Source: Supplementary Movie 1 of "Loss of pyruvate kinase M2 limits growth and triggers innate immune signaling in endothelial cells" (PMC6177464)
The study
The authors remove the glycolytic enzyme pyruvate kinase M2 (PKM2) from endothelial cells, the cells lining blood vessels, in human cell cultures, zebrafish and mice, and test what this does to metabolism and vessel growth.

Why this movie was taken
It follows the intersegmental vessels (ISVs) in a living zebrafish embryo lacking both fish counterparts of PKM2: maternal-zygotic pkma2 mutant and pkmb-/-. The embryo carries Tg(kdrl:EGFP), which labels endothelial cells. It is a confocal time-lapse between 26 and 48 hours post fertilization (hpf). The first and last frames show one panel in inverted greyscale, so signal appears dark on a pale background. No clock, label or scale bar is visible in these two frames; the frame interval is not stated. The description lists only the mutant, with no wild-type embryo for comparison.

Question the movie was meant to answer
How do endothelial cells of the ISVs behave over time in an embryo without Pkm2?

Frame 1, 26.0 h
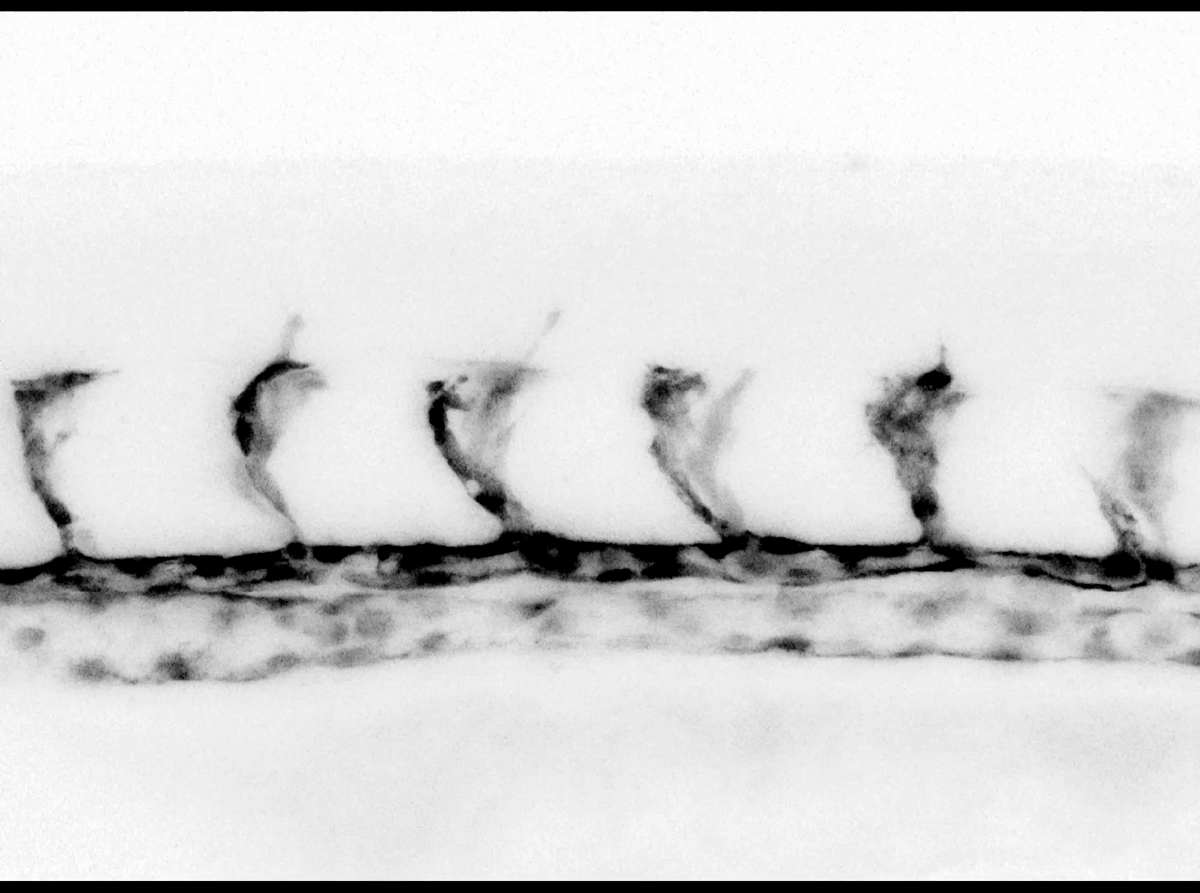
Endothelial cells are sprouting from the dorsal aorta to build the intersegmental vessels (ISVs), one pair at each somite boundary. In wild-type zebrafish, somite VEGF drives this: a leading tip cell extends filopodia and migrates dorsally, stalk cells follow and divide, and Notch signalling limits how many cells lead. At the roof of the trunk, neighbouring sprouts join into the dorsal longitudinal anastomotic vessel (DLAV), then lumenise and carry blood. Pkm2 catalyses the last step of glycolysis, phosphoenolpyruvate to pyruvate, yielding ATP. The mutant tests whether endothelial cells without it can still migrate, divide, connect and keep their vessels; maternal-zygotic loss also removes pkma2 supplied by the egg.

Here sprouting has clearly begun without Pkm2. The aorta is strongly kdrl:EGFP-positive above the paler, wider cardinal vein, and most sprouts have climbed to one common level, probably the horizontal myoseptum, where their leading cells broaden sideways. Wild-type tips also tend to slow there. Several send thin processes further dorsally, so guidance and protrusion are working. One near-side sprout is still short, while fainter vessels beside several sprouts are probably their partners on the opposite flank. No DLAV exists yet. Without a wild-type embryo, I cannot say whether this is delayed.

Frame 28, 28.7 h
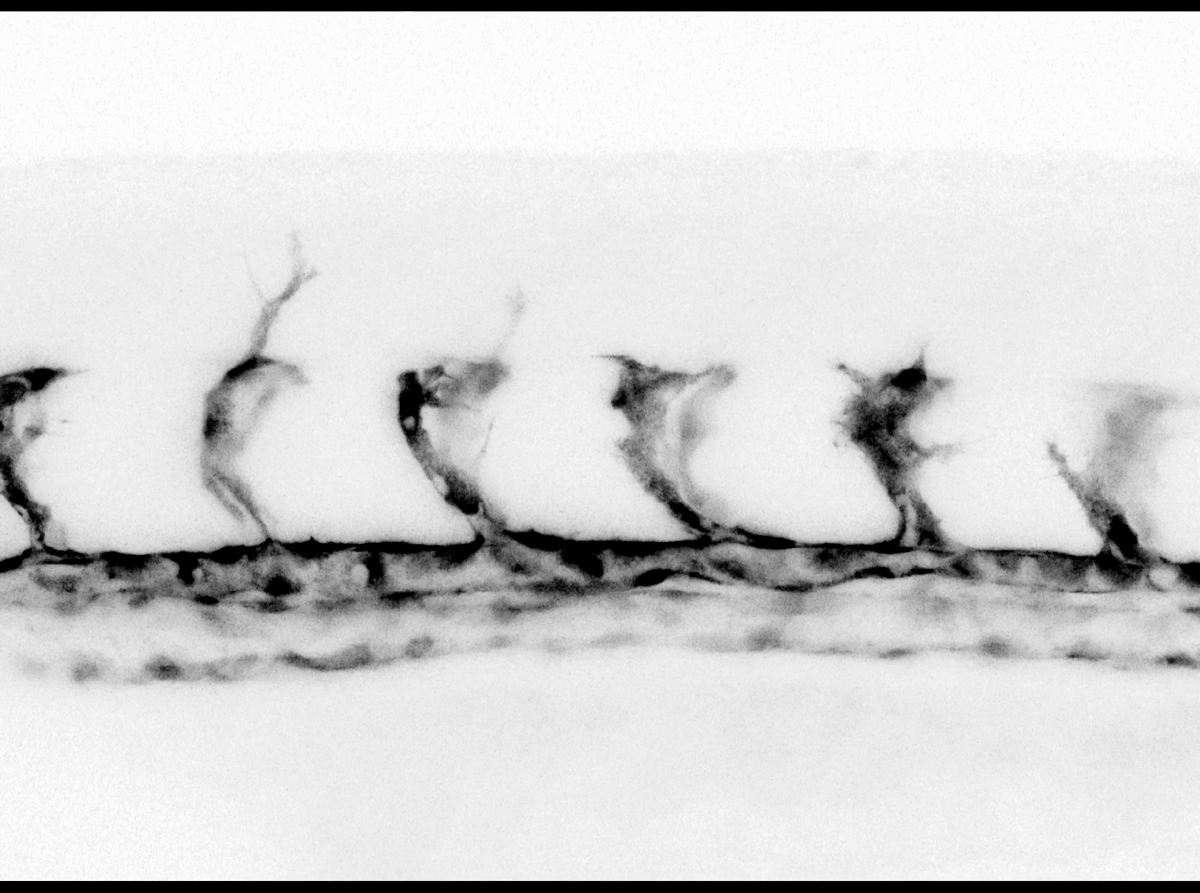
The aorta inflates abruptly at the end of this interval. Between 28.5 and 28.6 h its lower wall drops and the vessel widens by about half in mid-trunk, less toward the short sprout, while the vein beneath is squeezed. Onset or recovery of blood pressure is the likeliest cause, though no flow is visible. Within minutes GFP-excluding pockets open at the base of the fifth sprout and a pale slit clears in the leader's lower stalk, so pressure is probably pushing into sprouts that lack Pkm2.

Dorsal advance is uneven: most tip cells remain at the presumed myoseptum, while one has crossed it. That leader's process branches at its tip from about 26.7 h and keeps lengthening to nearly three times its earlier length, so actin-based protrusion persists. Most of its GFP-rich cytoplasm stays below. The fifth cell puts out side protrusions, the third pair's faint process dims and returns slightly higher, and the short sprout thickens and lengthens modestly.

No neighbours have joined. In wild-type trunks, tip cells contact each other to start the DLAV at around 30 h (PMC11550478), so delay can't yet be judged.

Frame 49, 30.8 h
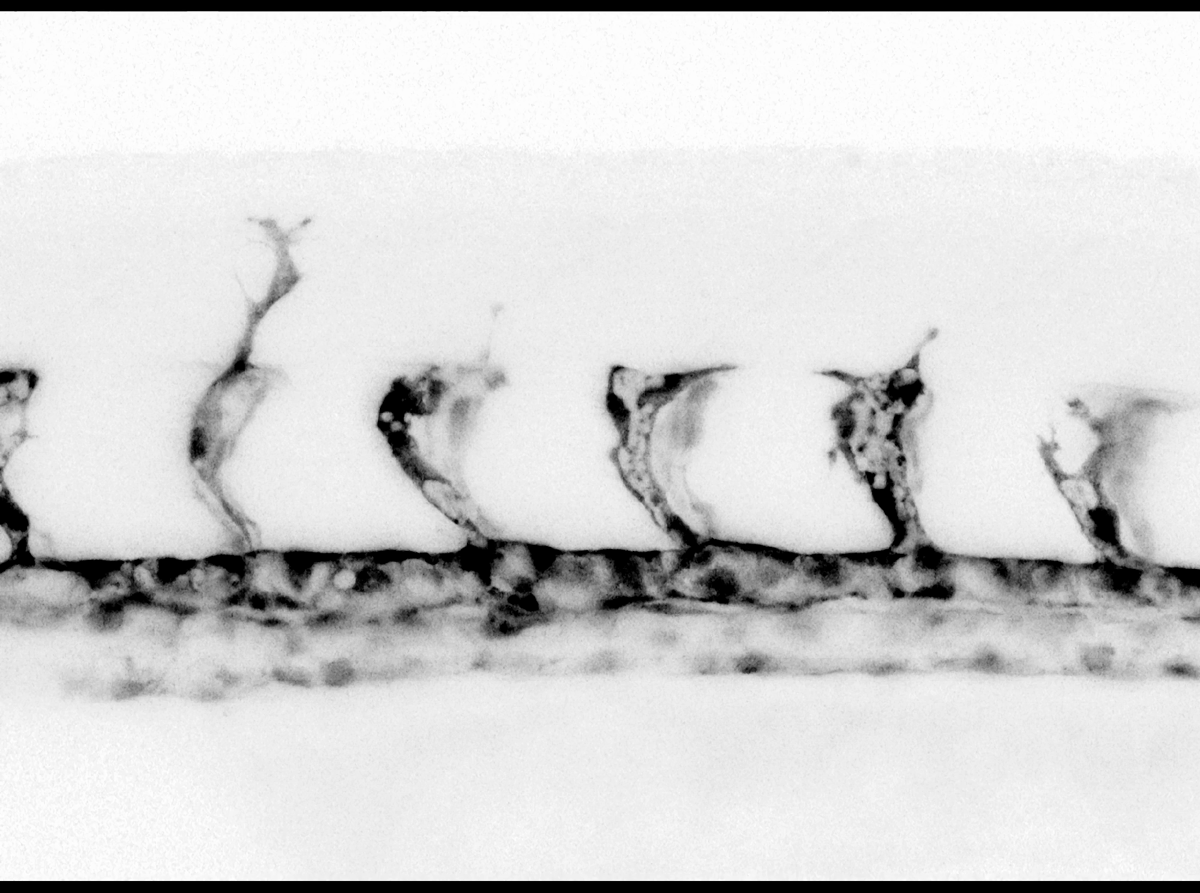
Fluid pressure from the inflated aorta is probably now reshaping the stalled sprouts. GFP-excluding pockets begin near the aorta and spread dorsally: in the third sprout they open by about 29 h, in the fifth they fill most of the body, and they follow in the fourth and the short near-side sprout, squeezing labelled cytoplasm into thin partitions. The aorta keeps widening meanwhile. In other zebrafish ISVs, blood pressure drives inverse blebs into endothelial cells as lumens expand, and actomyosin retracts them (PMC7603353). The timing, the start near the aorta and the rapid shape changes fit that better than stress vacuolation, which isn't excluded. The leader's lower stalk already shows a pale core between two walls, an early lumen segment, so lumen opening starts without Pkm2, though no sprout shows a continuous lumen.

The leading tip gains little height, but its dorsal process thickens as more GFP-rich cytoplasm moves in, and its end spreads into opposed branches, perhaps seeking neighbours at the roof. The fifth sprout has pushed a short process past the presumed myoseptum, yet its bulk remains below. Protrusion persists, whole-cell advance is slow, and no DLAV forms.

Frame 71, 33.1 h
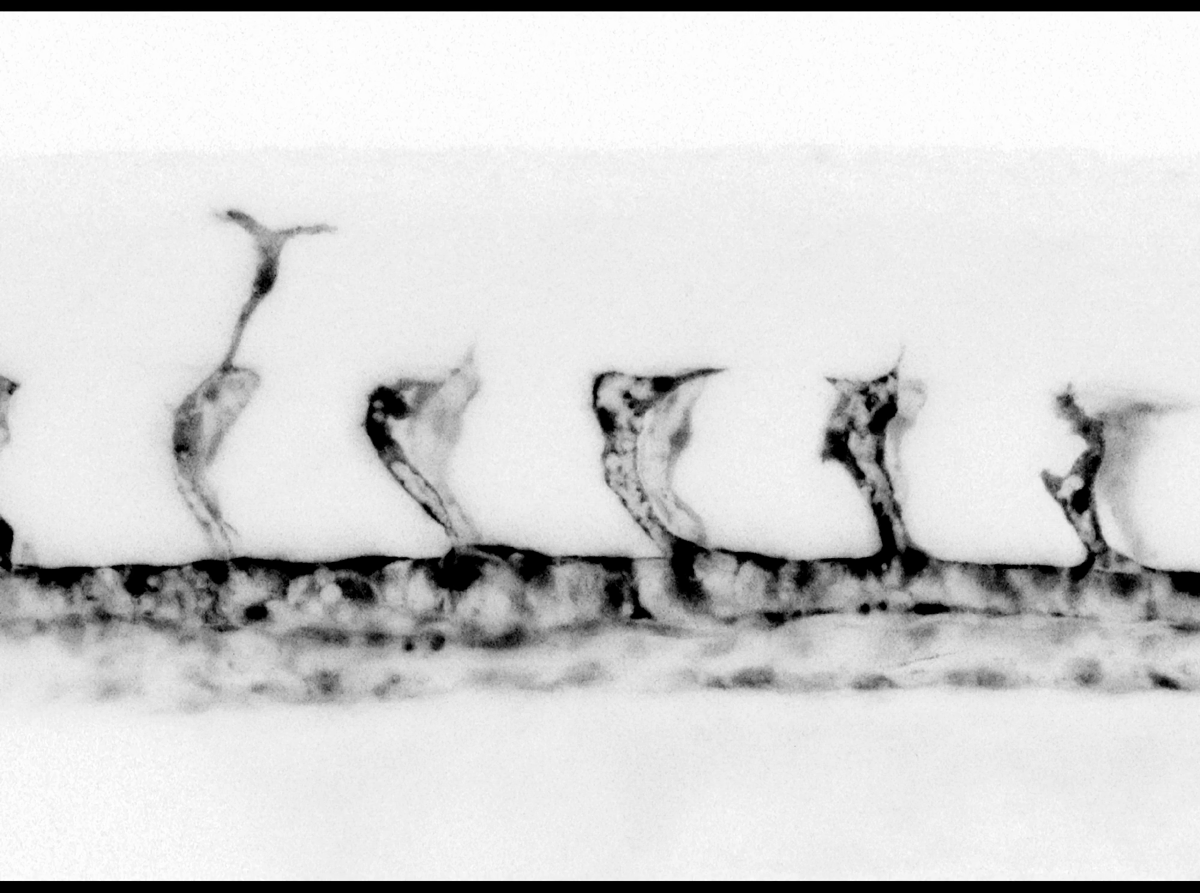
The leading endothelial cell now moves its body as well as its protrusion. A GFP-rich mass, probably the region holding its nucleus, climbs the dorsal process and leaves a thin stalk below, while the tip's small fork opens into two arms pointing along the trunk toward neighbouring segments. Wild-type tip cells make this T shape when starting the DLAV, so loss of Pkm2 does not block translocation or the turn. No partner is within reach, because the other sprouts remain at the presumed myoseptum, and the fifth sprout's dorsal process shortens.

The GFP-excluding pockets are reversible. In the third sprout they resolve into a longer pale channel near the aorta, which favours lumen formation. In the fourth, a channel opens and then subdivides again, while the fifth narrows and becomes denser, perhaps because pressure or connection to the aorta is not sustained. Stress vacuolation remains possible. The short near-side sprout changes shape and now reaches nearly the common level.

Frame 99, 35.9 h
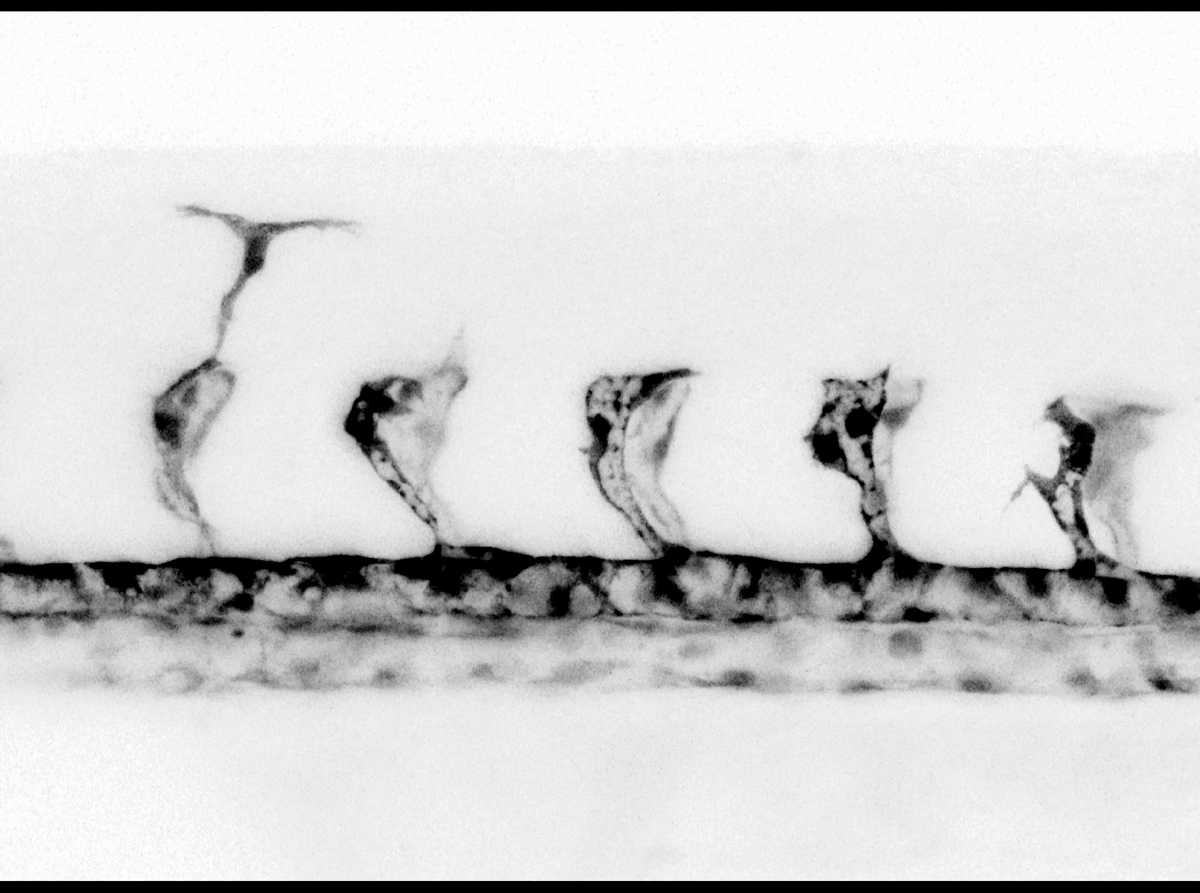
The leading endothelial cell puts its growth into sideways reach, as a wild-type tip cell does when seeking DLAV partners. Its two arms extend along the trunk to about one and a half times their earlier span, gaining little height, while the GFP-rich mass settles just below their junction and the stalk beneath stays thin. Without Pkm2 this cell still polarises and extends, but it remains unpaired because its neighbours have not crossed the presumed myoseptum.

Those cells are still dynamic. The short near-side sprout raises an irregular dorsal process around 34 h, withdraws it, then sends a fine process sideways from lower down. The fifth collects dense cytoplasm in a lateral bulge while its stalk thins; division is possible, but no nuclear marker shows it.

In the third sprout, the pale channel repeatedly opens and breaks into beads, ending subdivided. That weakens the case for a stable lumen: pockets may fuse and collapse without sustained pressure, though stress vacuolation remains possible.

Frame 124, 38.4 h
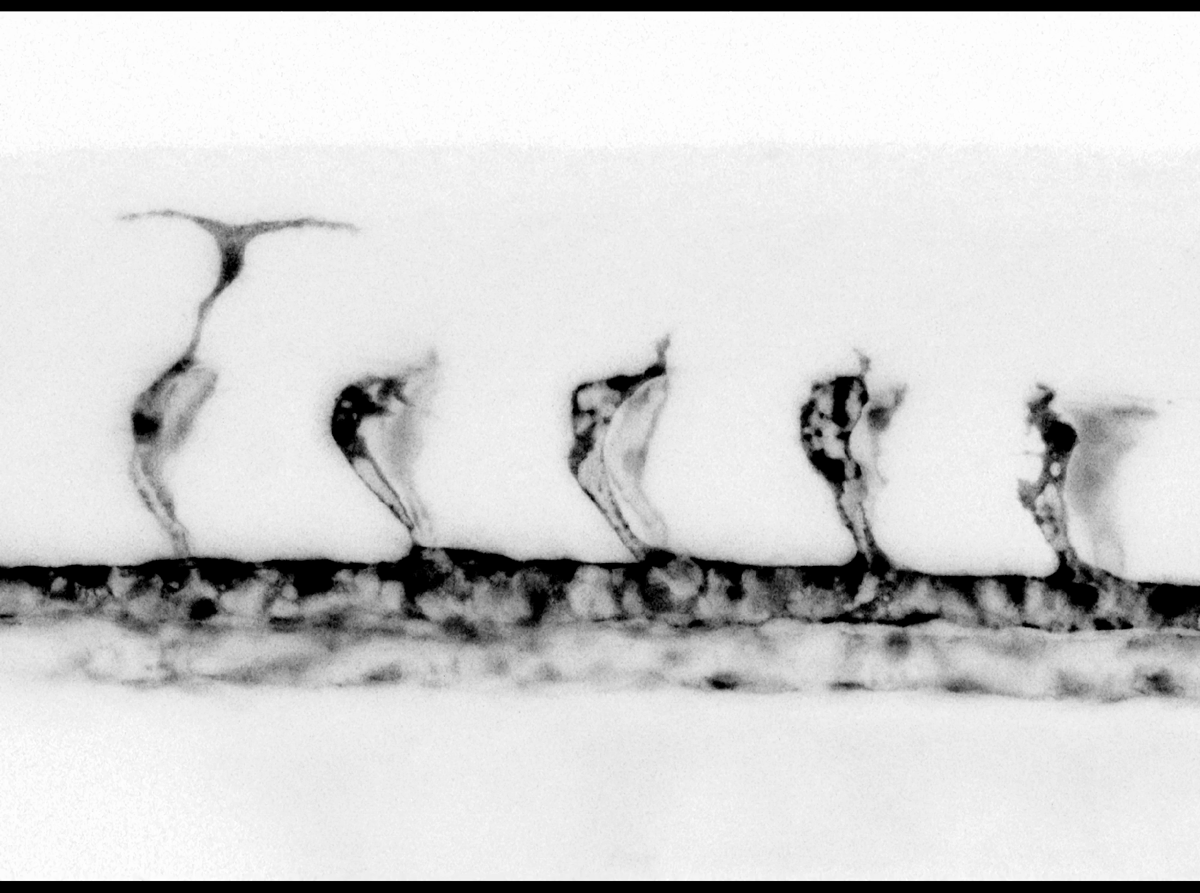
The stalled endothelial cells are starting to turn dorsally again, but without Pkm2 they still protrude more readily than they move. The fourth sprout's cell swings its sideways tip upward from about 36.3 h into a short, blunt process, while its body stays at the presumed myoseptum. The fifth raises a small dorsal spike only near the end. The short near-side sprout lifts its ragged tip slightly and its sideways process becomes blunter.

The leading cell reaches further: its arms lengthen in both directions to roughly a third more span, mostly after 38 h, with no gain in height. It still finds no partner for a DLAV.

Pale channels now run with fewer breaks through the lower third and fourth sprouts, reviving the case for lumen formation there. The fifth and short sprouts keep reshuffling separate pockets, so fusion probably remains unstable, or stress vacuolation persists. The fifth's bulge merges back into its body without a visible division.

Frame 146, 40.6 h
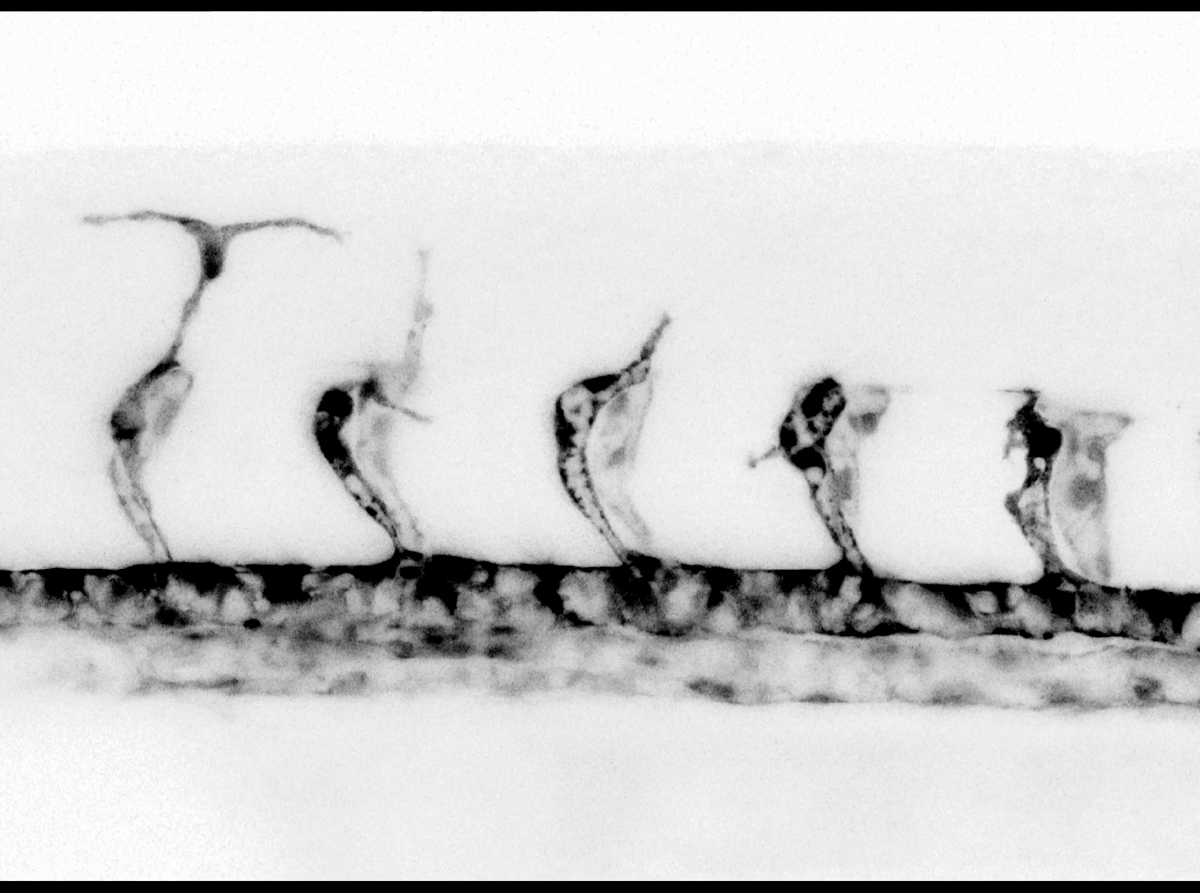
A second endothelial cell now climbs toward the DLAV level, so the leader may soon have a partner. The third pair's faint cell, probably on the opposite flank, drives a thin process dorsally from 38.4 h to about 39.9 h, then nearly stops just below the leader's outstretched arm. Small swellings on the stalk by 40.6 h suggest cytoplasm following. The leader gains little span or height, and a clear gap remains. Delayed crossing of the presumed myoseptum without Pkm2 therefore isn't permanent arrest.

The near-side third cell instead extends a lateral process from about 39.1 h and keeps it. The fourth's blunt tip lengthens into a tapered process containing GFP-excluding pockets, while the fifth withdraws its dorsal spike by about 39.5 h and later protrudes laterally below its head. The short sprout flattens its tip sideways.

Channels in the third and fourth sprouts break into beads again, so lumens there are probably still unstable; stress vacuolation isn't excluded.

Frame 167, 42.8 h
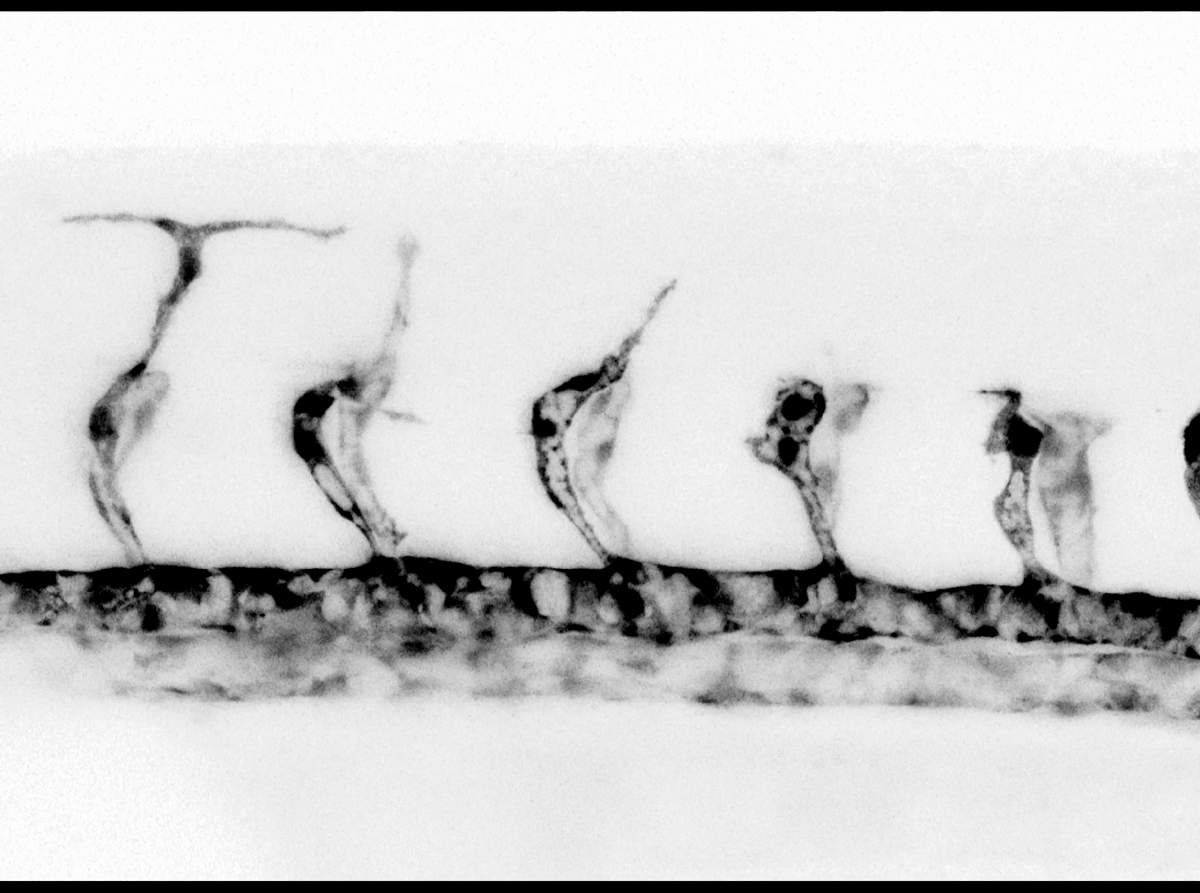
The fourth sprout's endothelial cell now becomes the third to climb, as its tapered dorsal process lengthens by roughly half, mostly between 41.7 and 42.3 h. GFP-rich cytoplasm gathers at the process base, suggesting the body may follow. The third pair's faint cell gains only slight height, but its process fills out. The leader's arm toward it extends modestly around 42.3 h, narrowing the gap without contact. Wild-type trunks normally have a joined DLAV well before this age, so delayed advance without Pkm2 is now the likelier reading, though imaging stress remains possible.

In the near-side third sprout, separate pockets give way to one long spindle-shaped compartment that widens from 42.0 h and persists. This favours pocket fusion toward a lumen, but dense cytoplasm still closes it above and no clear opening to the aorta shows. The fifth cell draws its lateral process into a broad lobe and stays vacuolated at the presumed myoseptum. The short sprout's lower stalk fills with small pockets, so stress vacuolation isn't excluded.

